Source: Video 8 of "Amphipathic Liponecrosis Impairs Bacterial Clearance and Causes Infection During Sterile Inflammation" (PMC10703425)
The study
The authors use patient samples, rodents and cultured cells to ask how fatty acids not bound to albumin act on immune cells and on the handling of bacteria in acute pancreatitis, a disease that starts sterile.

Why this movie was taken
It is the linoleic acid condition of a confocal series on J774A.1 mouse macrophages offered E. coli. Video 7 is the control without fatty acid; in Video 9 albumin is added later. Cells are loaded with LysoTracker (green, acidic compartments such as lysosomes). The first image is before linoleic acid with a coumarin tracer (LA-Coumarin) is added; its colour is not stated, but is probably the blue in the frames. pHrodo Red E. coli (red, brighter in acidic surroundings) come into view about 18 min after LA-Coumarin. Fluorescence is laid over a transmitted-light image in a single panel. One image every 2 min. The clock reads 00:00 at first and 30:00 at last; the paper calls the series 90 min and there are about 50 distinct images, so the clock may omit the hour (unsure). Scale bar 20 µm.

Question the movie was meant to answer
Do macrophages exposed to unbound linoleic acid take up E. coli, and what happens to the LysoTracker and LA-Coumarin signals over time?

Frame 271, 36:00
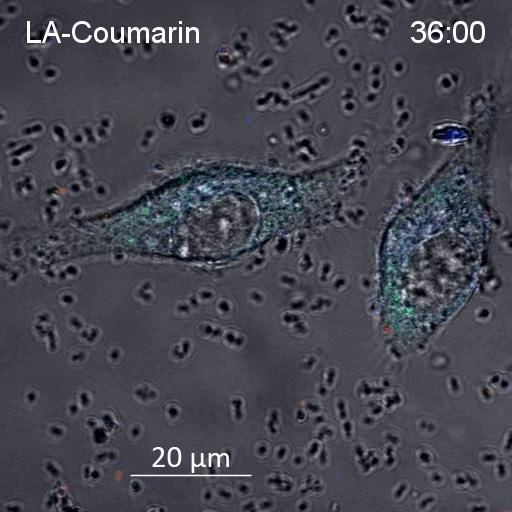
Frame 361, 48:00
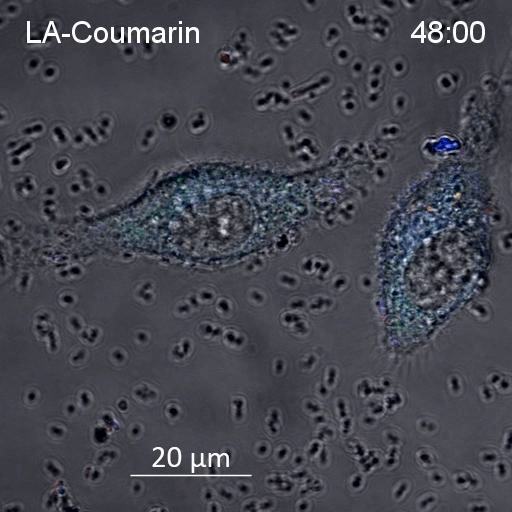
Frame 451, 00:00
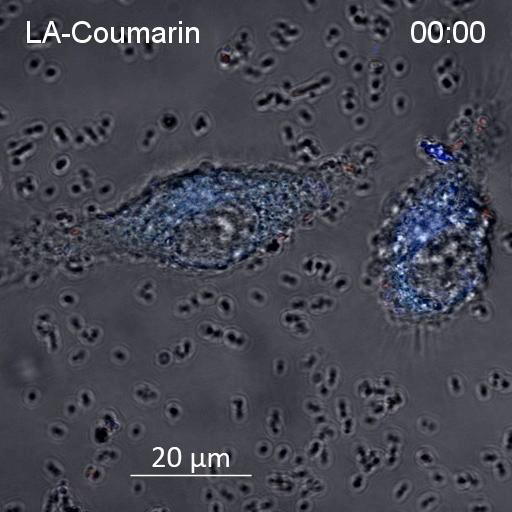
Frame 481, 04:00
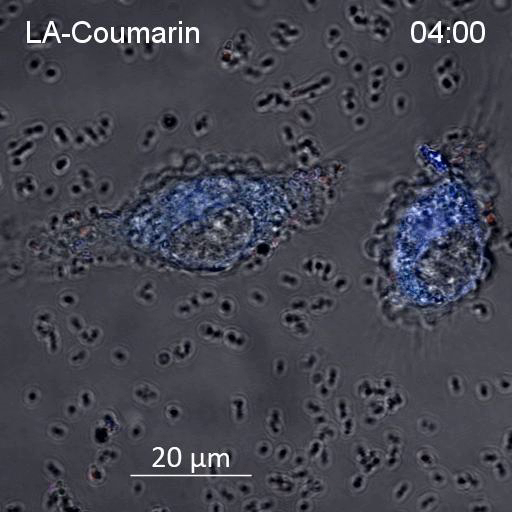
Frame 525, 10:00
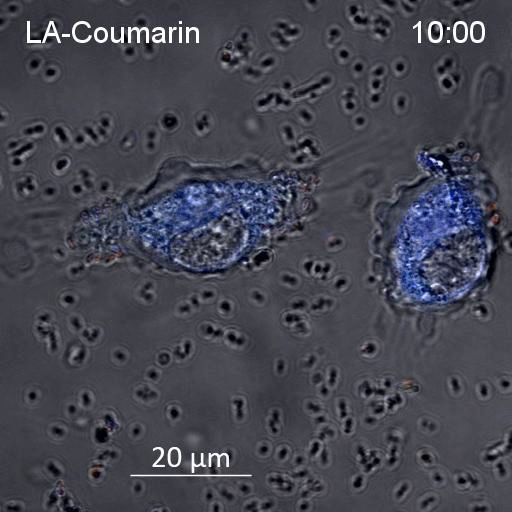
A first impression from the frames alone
The second LA-Coumarin rise begins as a smooth patch beside the nucleus. Seen: by about 50-56 min probable LA-Coumarin brightens in a fairly even zone against the nucleus in each cell, with an especially bright spot in the right-hand cell near 58 min. The rest of the cytoplasm follows, and the patch still looks smoother than the granular surroundings minutes later. Known: ER and Golgi gather near the nucleus, and acyl-chain tracers are processed in ER. Inference: simple leakage might be expected to brighten the whole cell or its edge first, so a perinuclear start suggests release or accumulation of tagged lipid in ER or Golgi, or a change in tag environment there. Greater cell thickness over this zone is the main alternative.

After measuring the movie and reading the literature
Late fatty-acid brightening strengthens an existing perinuclear pattern
When labelled linoleic acid brightens a second time in two failing macrophages, it is brightest beside the nucleus, but that zone was already brightest about 20 minutes earlier, and in only one of the two cells does it pull clearly ahead of the rest.

What cannot be tested comes first: there are two cells, no organelle marker, no z-stack, no volume dye, and no other opened movie keeps linoleic acid this long without albumin (0 of 5). So the cause, and any ER or Golgi identity, are untested.

Two macrophages take up coumarin-tagged linoleic acid. The tracer flares, fades, and from about 48 min brightens again in both. The first reader proposed that this rise starts as a smooth patch beside each nucleus.

I removed the transmitted-light image and the blue part of the LysoTracker colour. A juxtanuclear patch is present in 2 of 2 cells. It is not new: at 24-32 min it was already about twice as bright as distant cytoplasm in both, and the pattern just before the rise resembles that at 28 min (r 0.80, 0.70), though not closely the first uptake at 2 min (r 0.33, 0.45).

The patch clearly outpaces the rest in 1 of 2 cells. In the left cell, from 48 to 56 min, it gains 56% against 5% far away and 9% at the opposite rim; afterwards all gain alike. Fixed boxes agree at 56 min, but at 48-52 min the cell's arms are level with the patch, so even there it is not shown to start the rise. In the right cell, patch and opposite rim gain the same 46-47%, and far cytoplasm 21%. The 58-min bright spot is mainly a transmitted-light highlight. The patch becomes smoother than at 48 min, but was nearly as smooth at 24-28 min.

My reading, about even odds, is that tracer already held in membrane-rich cytoplasm near the nucleus brightens there most as the cells fail. Against it, the left patch gains more than proportionally without cell shrinkage, and the earlier pattern predicts the rise only weakly (r 0.29-0.53). Focus and thickness contribute: bacterial sharpness falls 4-15%, and left LysoTracker shows some of the same relative gain. Tag environment is another possibility, since the group's earlier paper made the tracer from 7-hydroxycoumarin azide.

By eye, tracer is also enriched near the nucleus during early uptake in Videos 1, 2 and 5. The paper's Figure 3G shows these cells blue at 90 min, and Figure 3I plots tracer only with albumin; I found no comment on where the late rise begins. Nearest outside the paper, a palmitate tracer collects in the Golgi of beta cells. What remains is one cell's brief patch lead: ordinary in kind and of low interest.

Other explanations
(1) Real local accumulation or release of tagged lipid in ER/Golgi, then spread. For: left cap lead at 54-58 min; right cap/far rise. Against: 1 of 2 cells, onset at 48-52 min not cap-first, no marker. 20%.
(2) Change of tag environment (pH, polarity). The group's earlier paper made LA-coumarin from 7-hydroxycoumarin azide; such dyes depend on pH (established knowledge); the source says 3-hydroxycoumarin. For: LysoTracker loss shows the cells' acidic compartments are failing. Against: most of that loss precedes 48 min (left far green 18.0 at 24 min, 5.6 at 48 min). Untested. 15%.
(3) Thickness or focus alone. For: left green cap/far also rises, 1.96 to 2.36; bacterial sharpness falls 4-15% by 56 min. Against: right green cap/far unchanged near 2.4; total coumarin rises several-fold. 10% as sole cause; contributes to the others.
(4) Unmixing or overlay error. The 56-min order survives unmixing factors 0-0.6, but display scaling is unknown. 5%.

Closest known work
PMC10703425 (source, passages opened): same movie, tracer and cells; early mitochondrial enrichment described; start of the late rise is not. PMC9021209 (passages opened), nearest outside result: BODIPY palmitate collects early in the Golgi of INS-1 cells, with a Golgi marker; here a different acid, dye and cell, a late rise, and no marker. PMC6667493 (passage opened): fatty acid analogues in ER and lipid droplets of fed cells. PMC9045865 (passages opened): same group's tracer in endothelial cells, minutes only, reversed by albumin. PMC9085894 (opened, only a reference matched) and PMC8002861 (opened, no match): environment-sensitive fatty acid probes, abstracts in a check. PMC3467455 (abstract only): acyl-CoA synthetases at ER trap fatty acids. Left as new: only that a late brightening is uneven near the nucleus, with a clear patch lead in 1 of 2 cells.

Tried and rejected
Raw blue channel is dominated by transmitted light; replaced by blue minus red. The 58-min spot was rejected as a coumarin feature. Nucleus tracking failed in several left-cell images, so fixed boxes were added. The right lower-left box is invalid after about 60 min because the cell retracts out of it. Nuclear area after 60 min depends on the threshold and was not interpreted. Video 9 frame 91 gave unusable separation, and after albumin the purple overlay prevents separation there. No statistical test across cells is possible with two cells.

